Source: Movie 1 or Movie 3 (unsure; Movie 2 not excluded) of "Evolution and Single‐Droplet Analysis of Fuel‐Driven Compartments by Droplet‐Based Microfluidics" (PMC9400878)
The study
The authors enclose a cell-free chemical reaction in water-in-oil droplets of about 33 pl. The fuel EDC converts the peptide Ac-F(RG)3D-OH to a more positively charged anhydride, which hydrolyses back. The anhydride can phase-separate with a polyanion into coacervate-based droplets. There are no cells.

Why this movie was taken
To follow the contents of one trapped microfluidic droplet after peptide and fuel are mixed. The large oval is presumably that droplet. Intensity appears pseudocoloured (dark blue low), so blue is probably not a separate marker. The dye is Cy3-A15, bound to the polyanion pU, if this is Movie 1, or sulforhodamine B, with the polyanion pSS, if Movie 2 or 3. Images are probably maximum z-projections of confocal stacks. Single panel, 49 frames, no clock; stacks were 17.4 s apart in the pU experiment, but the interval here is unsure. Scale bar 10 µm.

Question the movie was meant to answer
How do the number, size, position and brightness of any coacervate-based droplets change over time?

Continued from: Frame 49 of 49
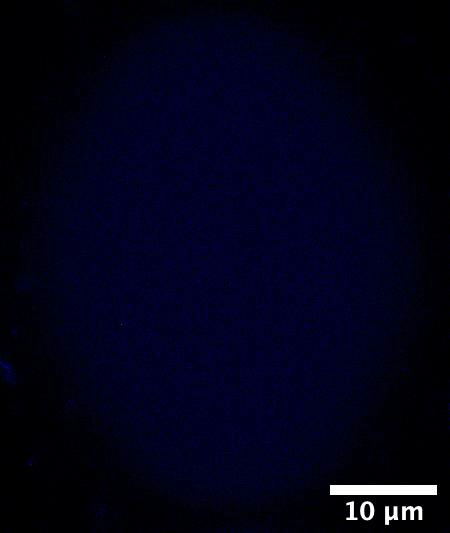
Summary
The water-in-oil droplet encloses peptide, polyanion and a finite dose of EDC. EDC makes a more positively charged anhydride that probably condenses with the polyanion, while hydrolysis removes it. The timing fits this cycle, but the movie measures neither EDC nor anhydride. Times assume 17.4 s per frame, which is uncertain. The dye was nearly uniform in frame 1, and by frame 2 (about 17 s) hundreds of coacervates had condensed throughout. They drew most of the dye out of solution and coarsened, mainly by fusion, to a few tens by frame 14 (3.8 min). Several large ones then merged in the lower middle by frame 19 (5.2 min), giving a body about 5 µm wide by frame 24 (6.7 min). Coarsening slowed as partners became scarce. From about frame 24 the solution brightened again while the large coacervates dimmed, so they were losing dye minutes before they visibly broke up. From frame 38 (10.7 min) they vacuolated, and the largest swelled to about 7 µm. Only wisps remained at frame 45 (12.8 min), and the vessel was uniform by frame 46 (13 min).

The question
The movie answers it clearly for number and apparent size, and partly for position and brightness. Number rose from none to hundreds (frames 1-2), fell steadily (frames 5-30), then reached zero (frames 45-46); the lone spot of frame 1 stays in one place almost to the end and is probably residue. The largest coacervate grew from about 1 µm to 5 µm, swelled to 7 µm at frame 40, then shrank and dissolved. Large coacervates gathered in the lower middle (frames 15-24), but depth is hidden in projection, so settling is not shown. Larger bodies appeared brighter, then dimmed before dissolution; the brightest reach the top of the display from about frame 17, which hides part of their change. The solution fell to about a third of its starting brightness (frames 16-23) and returned to about 97% (frames 46-49), so the dimming was mainly release and not bleaching. Brightness is not a calibrated concentration, and the dye reports polyanion only if it is Cy3-A15. Fuel control is inferred, since no unfuelled droplet is shown.

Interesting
First, coacervates hollow before dissolving (frames 38-43), large ones earlier than those of about 2 µm. Falling anhydride may make dilute phase nucleate inside when released molecules cannot escape quickly. In bulk, the same kind of EDC-driven peptide-polyU coacervates also form vacuoles, swell and collapse late in the cycle, with hindered efflux proposed as the cause (PMC7560875). In a companion movie the coacervates shrank without visible hollows, so hollowing is not inevitable, though its conditions are not stated in the file. I am confident of the vacuoles, moderately of the cause. Changing the EDC dose or hydrolysis rate should shift their onset, and a dye for the dilute phase should show what fills them.

Second, contact does not ensure fusion. One pair seemed to touch for a frame or two before merging (frames 22-24), and another separated (frames 37-38). Slow drainage of the water film, or surface charge, could be limiting. Confidence is low to moderate because depth is hidden; fast 3D imaging and varied salt would test it.

Third, some coacervates stay put for many frames while others travel 10 µm or more. Three that had been fixed for 20 or more frames came loose within an interval or two of each other (frames 36-37), as dye release accelerated. Reversible interface pinning plus internal flow could explain this, with moderate confidence; loosening may also weaken adhesion, which is a guess. Inert tracer beads and a different surfactant would separate these.

